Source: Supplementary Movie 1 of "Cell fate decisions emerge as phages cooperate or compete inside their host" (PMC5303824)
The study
The authors infect E. coli with two differently coloured lambda phages and follow single cells, asking how individual phages choose between the lytic pathway (making new phage and bursting the host) and the lysogenic pathway (integrating into the host genome).

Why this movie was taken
It is a whole-field example of a mixed infection. Wild-type MG1655 cells, mixed with equal amounts of both phages, lie on an agarose pad of M9 maltose medium at 30 °C. Single panel, overlay of phase contrast and four fluorescence channels. Blue (mTurquoise2) and green (mNeongreen) are fused to the capsid protein gpD, marking infecting particles and capsid protein made in the lytic pathway. Yellow (mKO2, on the blue phage) and red (mKate2, on the green phage) report cI expression, the lysogenic pathway. Blue plus green looks cyan; yellow plus red looks orange. The first frame images phages in a z-stack; later images are every 5 min without z-stacks. Time 0 is typically about 15-20 min after warming to 35 °C. Clock in minutes; scale bar 2 µm.

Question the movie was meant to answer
What happens to each cell over time, and which reporters does it show?

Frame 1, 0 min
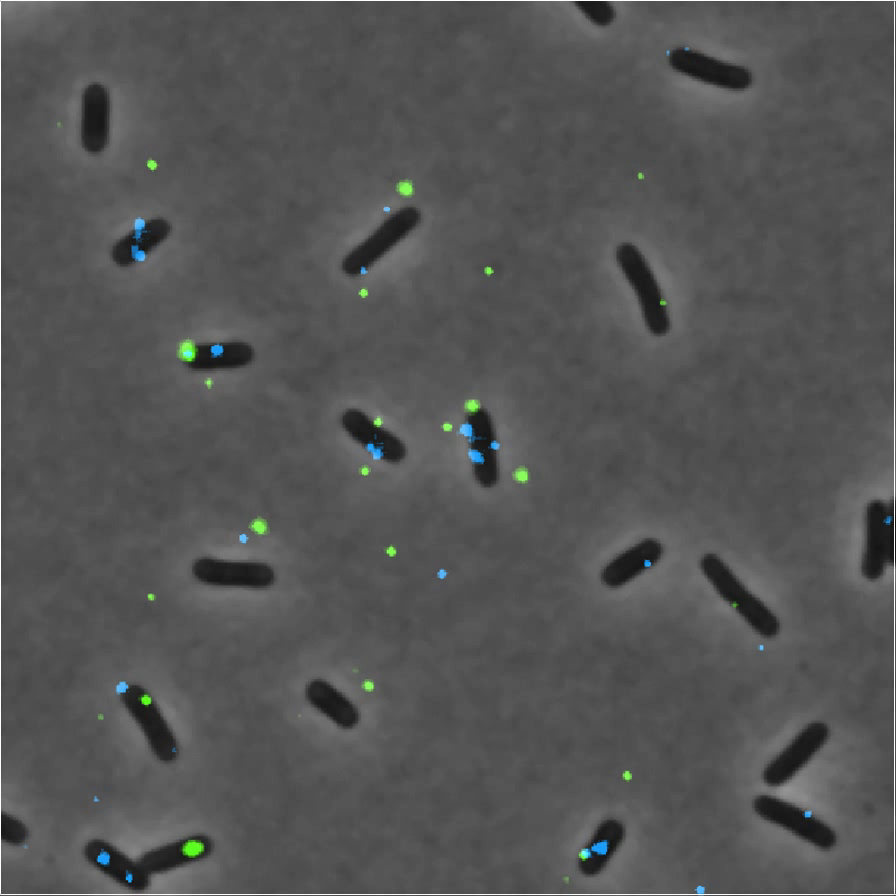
Phage lambda is at the start of infection here: particles are bound to E. coli, but neither developmental programme is visible yet. From other work, lambda attaches to the maltose porin LamB, which growth on maltose induces, and injects its DNA while the capsid stays outside. The phage genomes then share one cytoplasm. If CII accumulates, which more infecting phages favour, it activates cI and integration, giving lysogeny. Otherwise Q drives the late genes, including gpD, and the cell fills with virions and lyses. Two marked phages let the experiment ask whether co-infecting genomes act as one or contribute unequally.

At 0 min all gpD signal sits in discrete spots, as expected for incoming capsids, and no cell shows diffuse gpD or either cI reporter (mKO2, mKate2). Phage dose varies widely. One central cell carries several mTurquoise2 particles along its sides and an mNeongreen particle at its pole, its neighbour also has both types, other cells have a single particle, and a few have none evident. Some particles lie free on the agarose. Larger spots may be clustered or out-of-focus phages, so counts are approximate, and a bound capsid does not prove that its DNA entered. The dark, intact rods look healthy.

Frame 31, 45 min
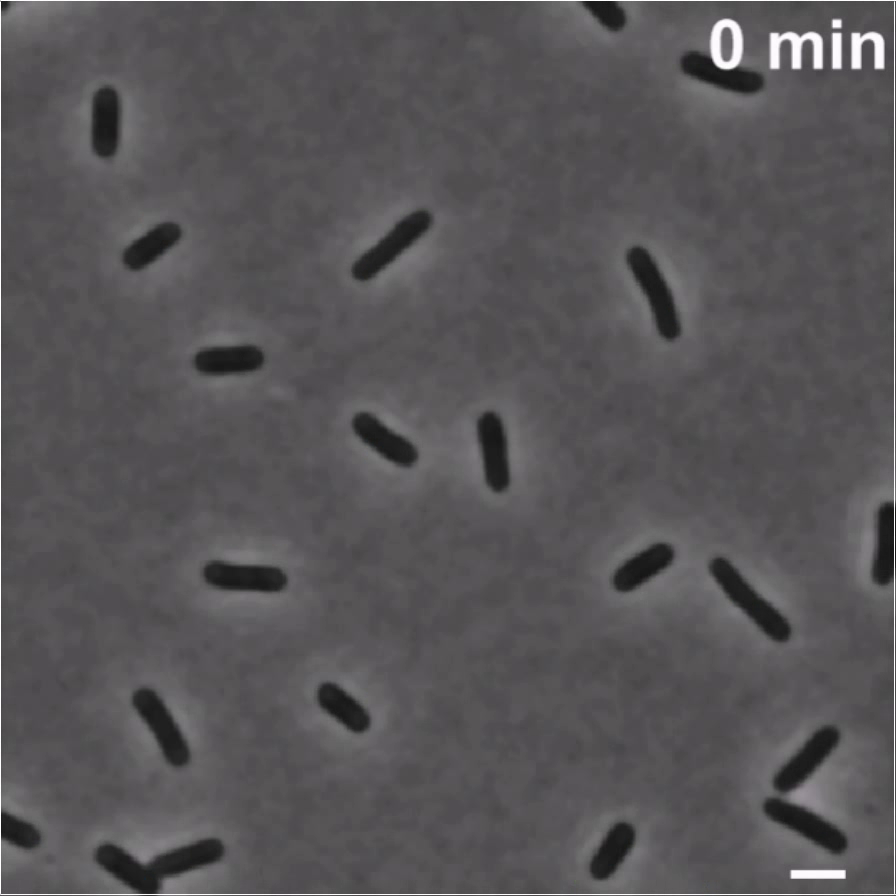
The infected E. coli have not visibly moved on: the movie's clock, shown here for the first time, reads 0 min, and each rod keeps its length to within about 3%, its place among its neighbours and its intact outline, with no growth, division or lysis. The gpD-labelled particles vanish everywhere at once, including those lying free on the agarose, so this marks the switch from the phage-detecting z-stack to time-lapse imaging, not capsid loss or uncoating.

This gives the reporter baseline. No cell shows gpD, mKO2 or mKate2 above background, so a later cell-filling gpD signal would report new late-gene expression rather than incoming capsids, and mKO2 or mKate2 would report cI transcription. The cells are probably not idle: 15-20 min after warming, many phage genomes have likely entered and begun early transcription, with CII perhaps accumulating in multiply infected cells. None of these reporters shows those steps, and fluorescent proteins also need time to mature.

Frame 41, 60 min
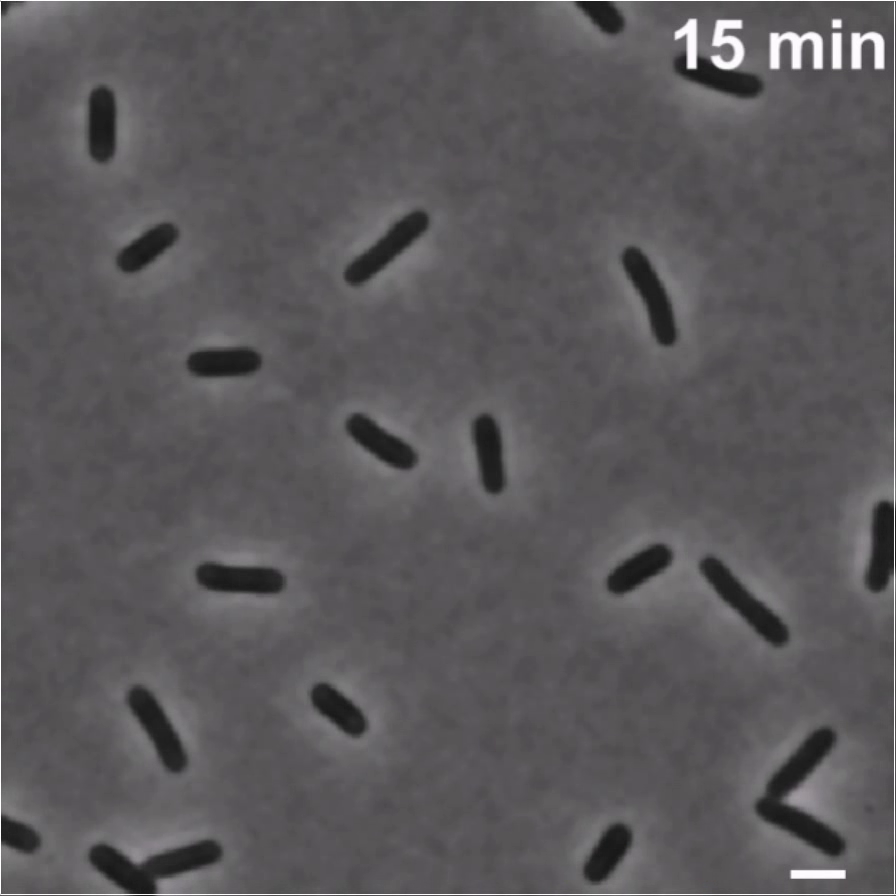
By 15 min on the movie's clock, most infected cells are still growing, but none has revealed a developmental choice. Most rods have lengthened by about 5-8%, and in one angled pair the ends have closed the gap and now touch. The exception is the central rod that carried the most particles at 0 min, which has not lengthened from its 3.1 µm. In other work, cells with more infecting lambda also elongate more slowly (PMC4126663), though one static rod cannot prove a dose effect. No cell has divided or lysed. In the rest, host metabolism and envelope synthesis continue, and the slow rate is plausible for maltose minimal medium at 30 °C. Growth does not mark a cell as uninfected, since lambda, unlike T4, does not rapidly shut down its host.

No cell shows gpD, mKO2 or mKate2 above background. About 30-35 min after warming, early genes are probably active and phage DNA may be replicating, but these steps are unlabelled. Late gpD transcription awaits Q, and strong cI transcription awaits CII. Folding and maturation of the fluorescent proteins add further delay, so this silence does not mean that the decision has not begun.

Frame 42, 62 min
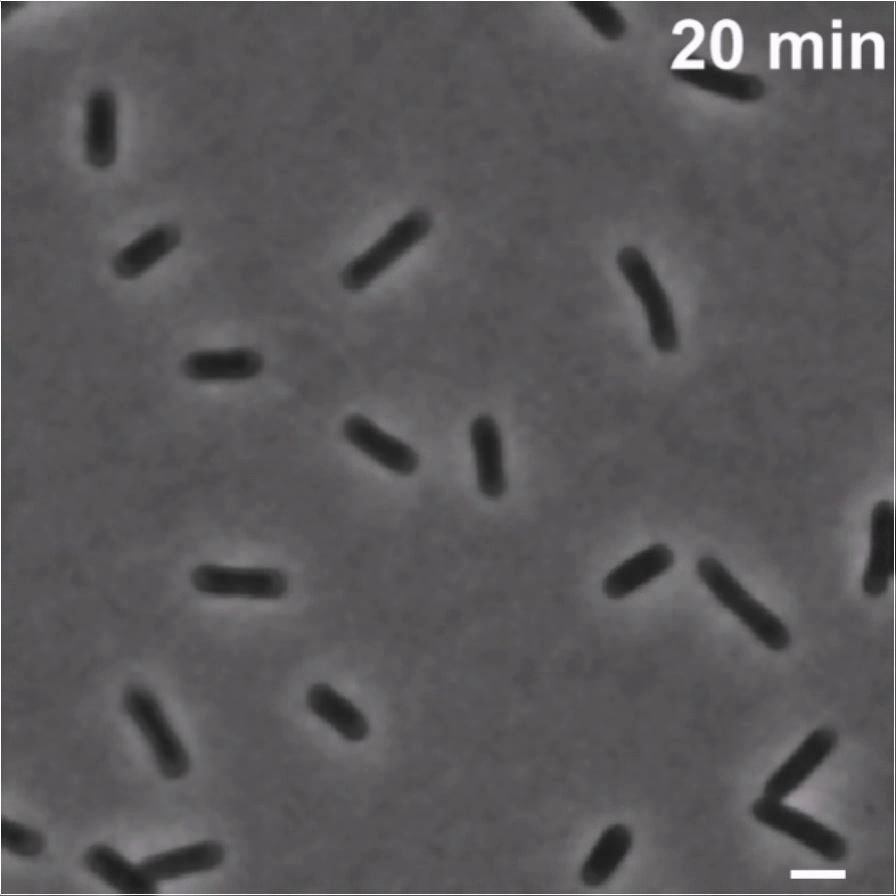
The infected cells have not visibly committed to either pathway at 20 min on the movie's clock. Every rod remains intact and undivided, and none shows cell-filling gpD, mKO2 or mKate2 above background. A slight focus change softens the rods' edges and makes several appear a few percent shorter than before, so growth over this step cannot be judged, and their paler interiors cannot be read as a phage effect.

The continued silence across cells that started with very different phage doses means that dose has not yet separated them by reporter, even though the most heavily loaded rod has already failed to lengthen. At roughly 35-40 min after warming, infected cells are probably passing from early expression and DNA replication towards the point where Q or CII activity decides the outcome. Reporter protein may already be forming, but too little is mature to detect, so this frame cannot separate undecided cells from recently committed ones.

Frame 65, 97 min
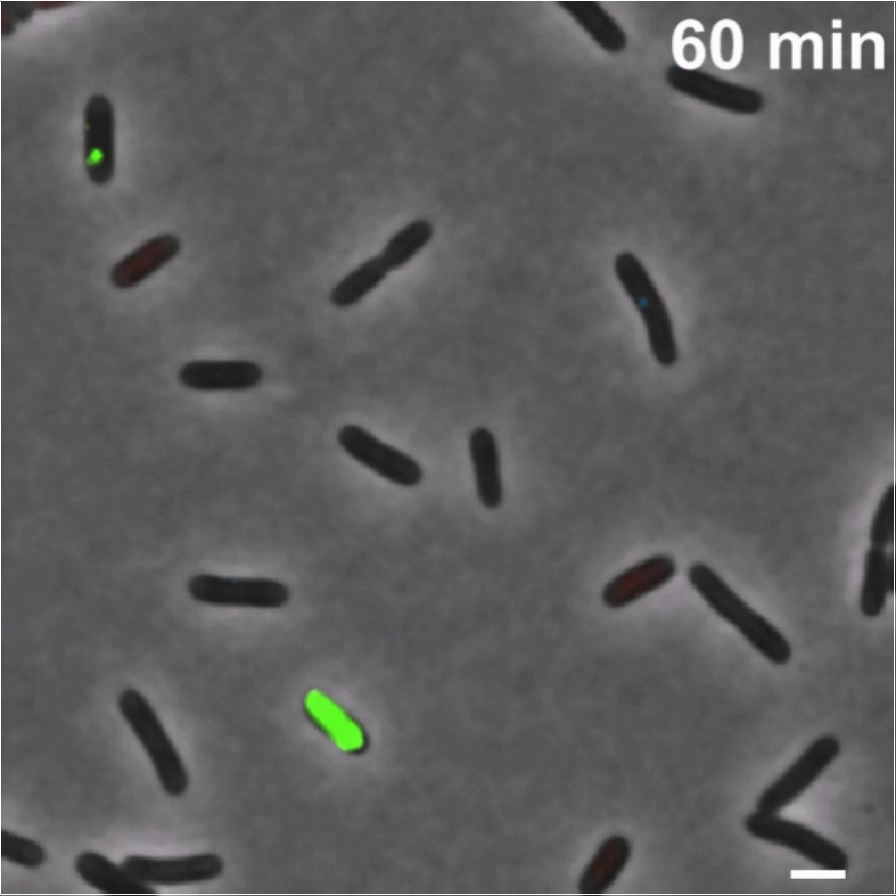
The infected population has split into different developmental paths. By 60 min on the movie's clock, one short cell is strongly lytic: mNeongreen-gpD first appeared as a faint focus at 35 min, formed several foci by 40 min, then enlarged and merged until it filled the rod. This is new late-gene product, and the foci are probably local sites where gpD collects on assembling capsids, perhaps near replicating phage DNA. A second cell began similarly about 10 min later, and the bent rod has carried a weak mTurquoise2-gpD spot since 55 min.

Three other short rods have turned on mKate2, two from about 40 min and one by 55 min. Their diffuse, weak signal reports cI transcription, the lysogenic response, though not yet integration. mKO2 is not evident, so visible cI expression comes from the mNeongreen phage. In the bright cell, display saturation could hide weaker mTurquoise2, so exclusive mNeongreen-phage development is unproven.

One reporter-negative rod is constricting deeply and an edge cell has divided or nearly so. Silence does not mean they are uninfected: the constricting rod had an mTurquoise2 particle at its end at 0 min. No cell has lysed.

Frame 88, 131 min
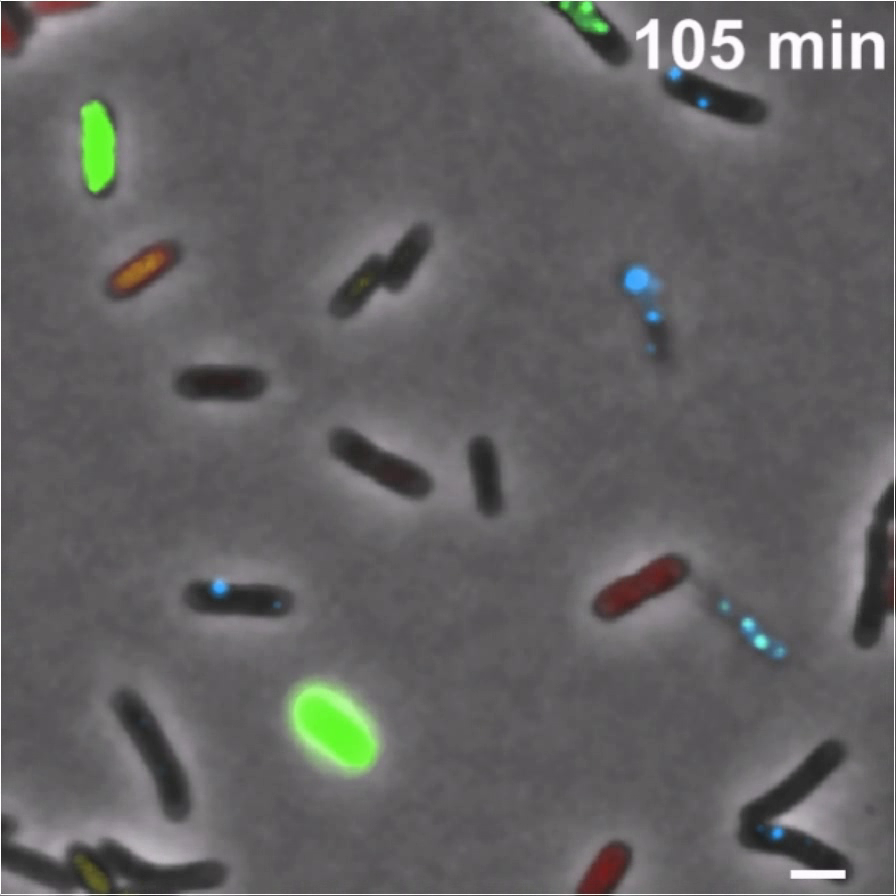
The infected cells have now reached lysis in some cases and stronger cI expression in others. The long rod beside an mKate2 cell showed its first mNeongreen-gpD focus at 65 min on the movie's clock and was intact with a few small foci at 80 min, yet by 85 min it was a ghost. Weak mTurquoise2-gpD had joined the foci before lysis, so both phages had probably made late protein there. It strengthened several-fold in the dead ghost, which fits slow maturation: in yeast, mTurquoise2 takes about 67 min against 12 min for mNeongreen (PMC8938947). The bent rod built up mTurquoise2-gpD foci, then lysed between 100 and 105 min. The brightest mNeongreen cell remains unlysed 70 min after its first focus, so gpD level does not set lysis timing; from other work, holin S does (PMC10865782).

One mKate2 cell gained mKO2 from 90 min, showing that both co-infecting phages express cI. Another mKate2 cell has lengthened markedly, consistent with cI restraining the lytic programme. Weak mKate2 in two central rods is only just detectable.

The constricting rod separated by 70 min, and one daughter now shows faint mKO2, so it was infected when it divided. Additional rods have begun forming gpD foci, so entry into late expression is staggered.

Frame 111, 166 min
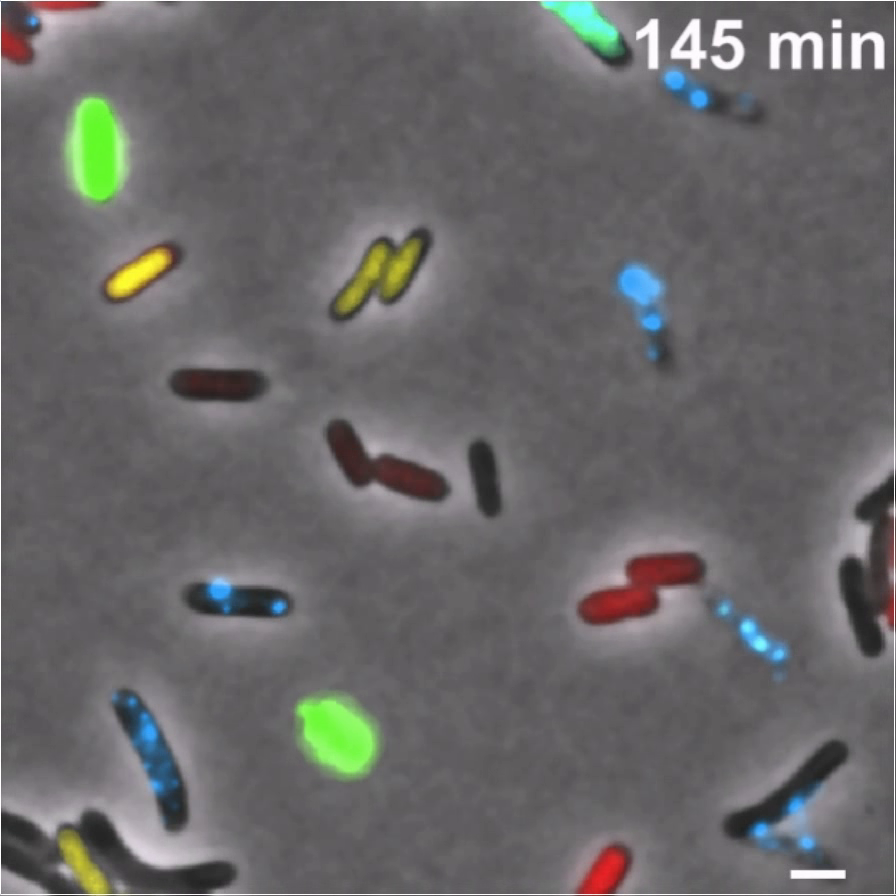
The two programmes now have opposite consequences for the host: lytic cells burst while cI-expressing cells divide. The brightest mNeongreen-gpD cell lysed between 120 and 125 min, collapsing into an irregular mass that keeps its gpD, so much of this capsid material is probably trapped in debris. An mTurquoise2 rod in the V-shaped pair lysed by 140 min, and another near the top edge by 145 min, each with only a few foci. The top-edge mNeongreen cell gained mTurquoise2-gpD, so both phages make late protein there. The long curved rod began late expression at about 110 min, and foci now stud its length.

The strong mKate2 cell divided by about 140 min, and a weakly mKate2-positive central rod has separated or nearly so. Both daughters of the earlier constricting rod now express mKO2, confirming that it was infected. In the dual-cI cell, mKO2 came to dominate the overlay. Inheritance of reporter and probably phage DNA fits lysogeny, but integration remains unseen.

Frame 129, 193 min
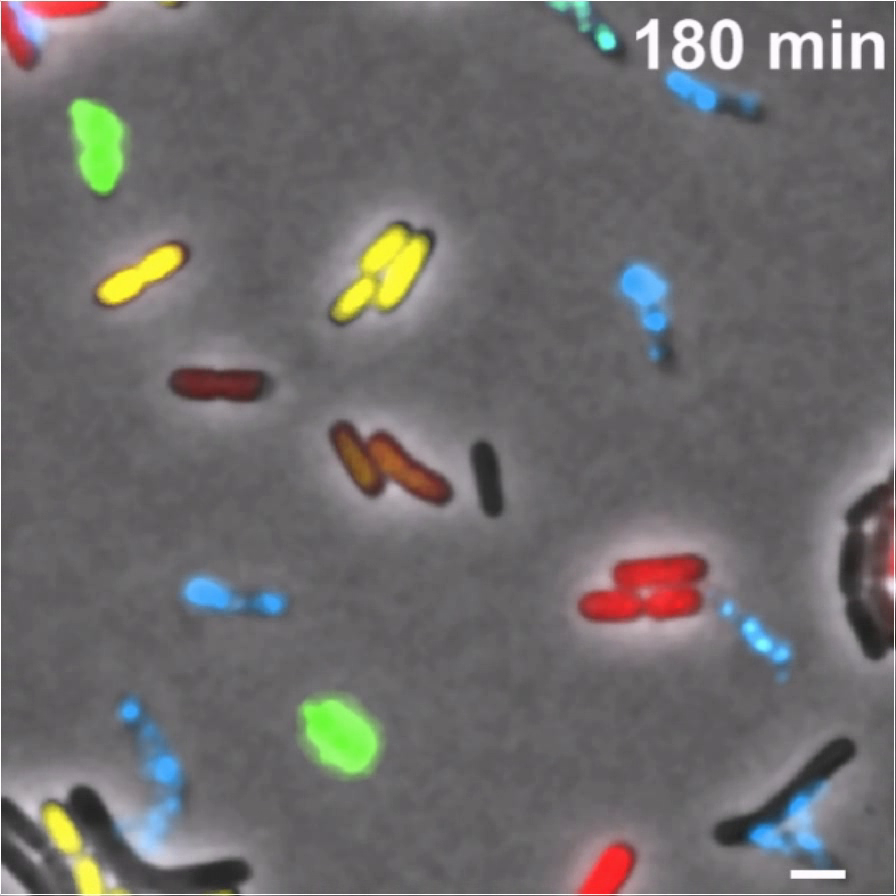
Lysis has now claimed every clearly lytic cell in full view, while cI-expressing cells keep growing and dividing. The isolated mTurquoise2-gpD rod and the top-edge cell making both gpDs lysed between 150 and 155 min. The upper mNeongreen cell followed between 165 and 170 min, and the long curved rod between 170 and 175 min, after gpD had spread through much of it. Each sudden loss of phase-dark contents fits abrupt holin-triggered lysis. Some ghosts brighten further, which probably reflects fluorophore maturation or settling rather than new synthesis.

The central mKate2 pair gained mKO2 by 165-170 min, so both phages express cI there. The late signal may mean later transcription or slower mKO2 maturation, so reporter order need not be cI order. One strong mKate2 daughter and one mKO2 daughter have divided or nearly so, and the dual-cI cell is constricting. Their rising, inherited signal fits stable lysogeny. The short reporter-negative rod has not grown at all, at about 3 µm since 0 min. It is the central cell that carried the most particles, so its arrest may follow infection, although DNA entry was not seen.

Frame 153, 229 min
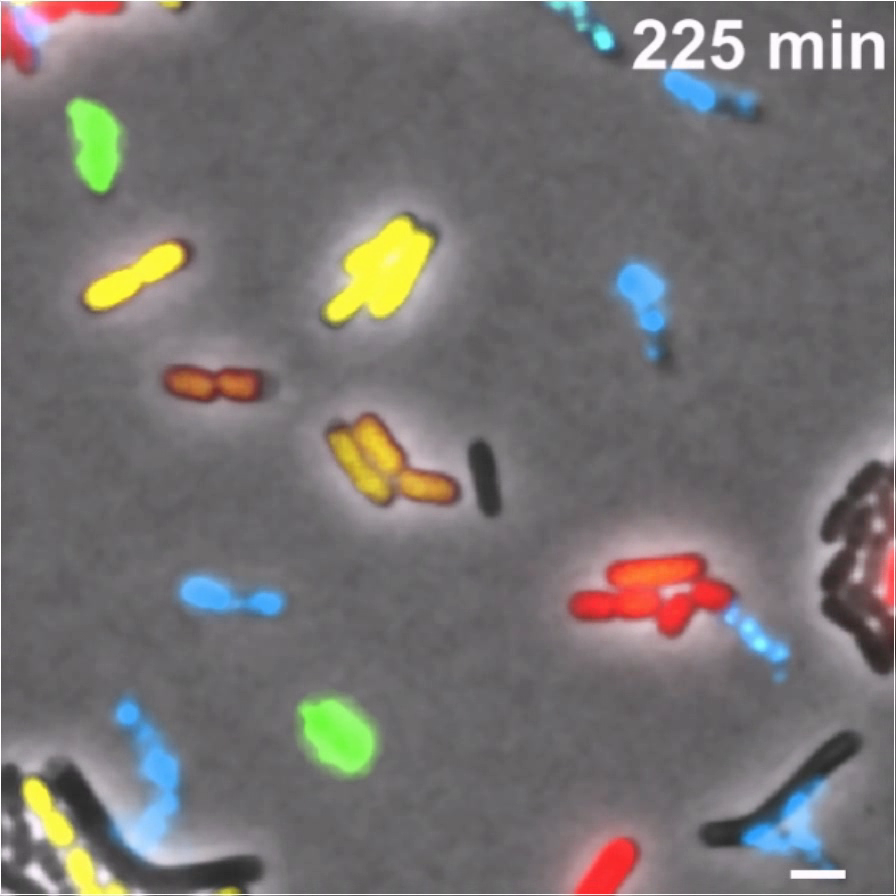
The surviving cI-expressing cells are now proliferating lineages, and more of them reveal cI activity from both phages. The weak mKate2 rod gained mKO2 while constricting deeply, clearly so by 200 min on the movie's clock. One central dual-cI cell divided around 195-200 min, and mKO2 now dominates in that lineage. The strong mKate2 family keeps dividing, and its upper rod has shown mKO2 since about 190 min. The lower-edge mKate2 cell does not, which argues against simple bleed-through, though saturation limits that test. Late mKO2 could reflect slow maturation, stronger cI expression or different retained copies of the phages, so single-reporter cells earlier were not proof of one-phage lysogeny.

No new lytic cell appears in full view, and the ghosts retain gpD. The reporter-negative rod beside the V-shaped ghost stays intact, showing no sign of secondary infection. The short reporter-negative rod remains static. The edge colonies consist of intact rods packed around bright gaps, and inner rods of the right-edge colony carry mKate2, so those hosts too are multiplying while expressing cI.

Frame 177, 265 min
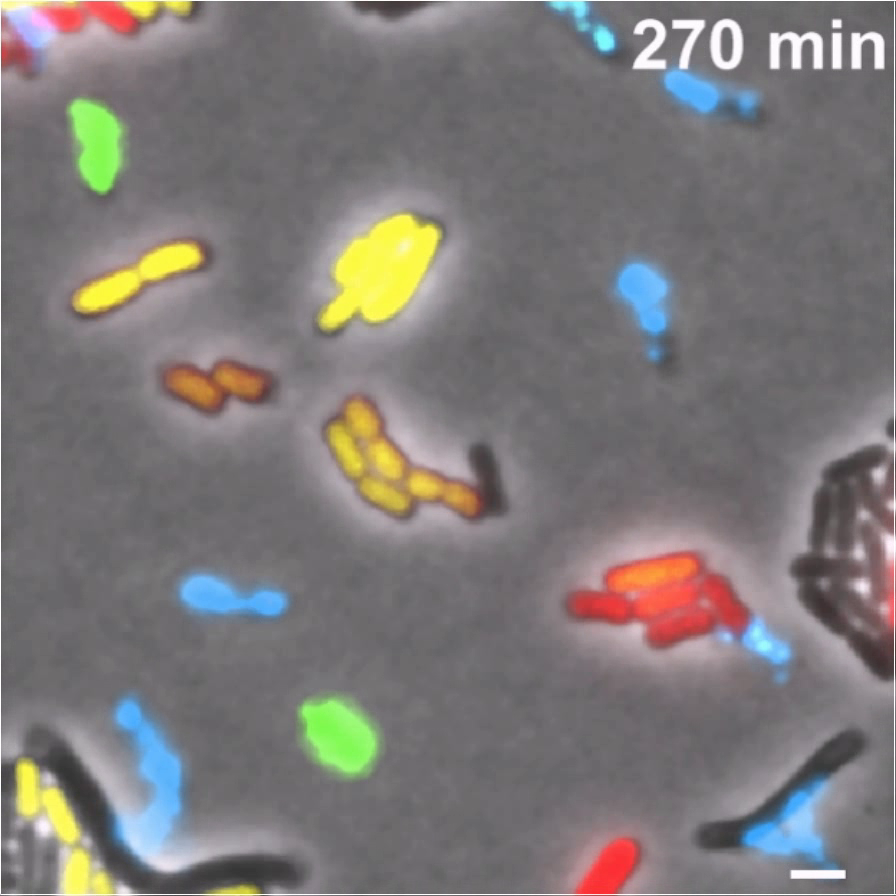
The cI-expressing survivors keep building lineages, with no new lysis in full view. In the central dual-cI family, both paired rods have divided and the third is constricting while it presses against the static reporter-negative rod. The weak dual-cI daughters have slipped past each other from about 245 min on the movie's clock, so they have probably separated, and each keeps both reporters.

The strong mKate2 family is becoming unequal: one rod shows clear mKO2 and a second a weaker signal, while the others remain mKate2-only. Uneven inheritance is a likely cause, since a phage integrated into one of several host chromosome copies, or left unintegrated, would not reach every descendant. Their mKate2 also dims, probably through dilution as the early CII-driven burst of cI transcription gives way to weaker maintenance; softer focus and bleaching may contribute.

Growing mKate2 cells push into the neighbouring ghost and displace its gpD.

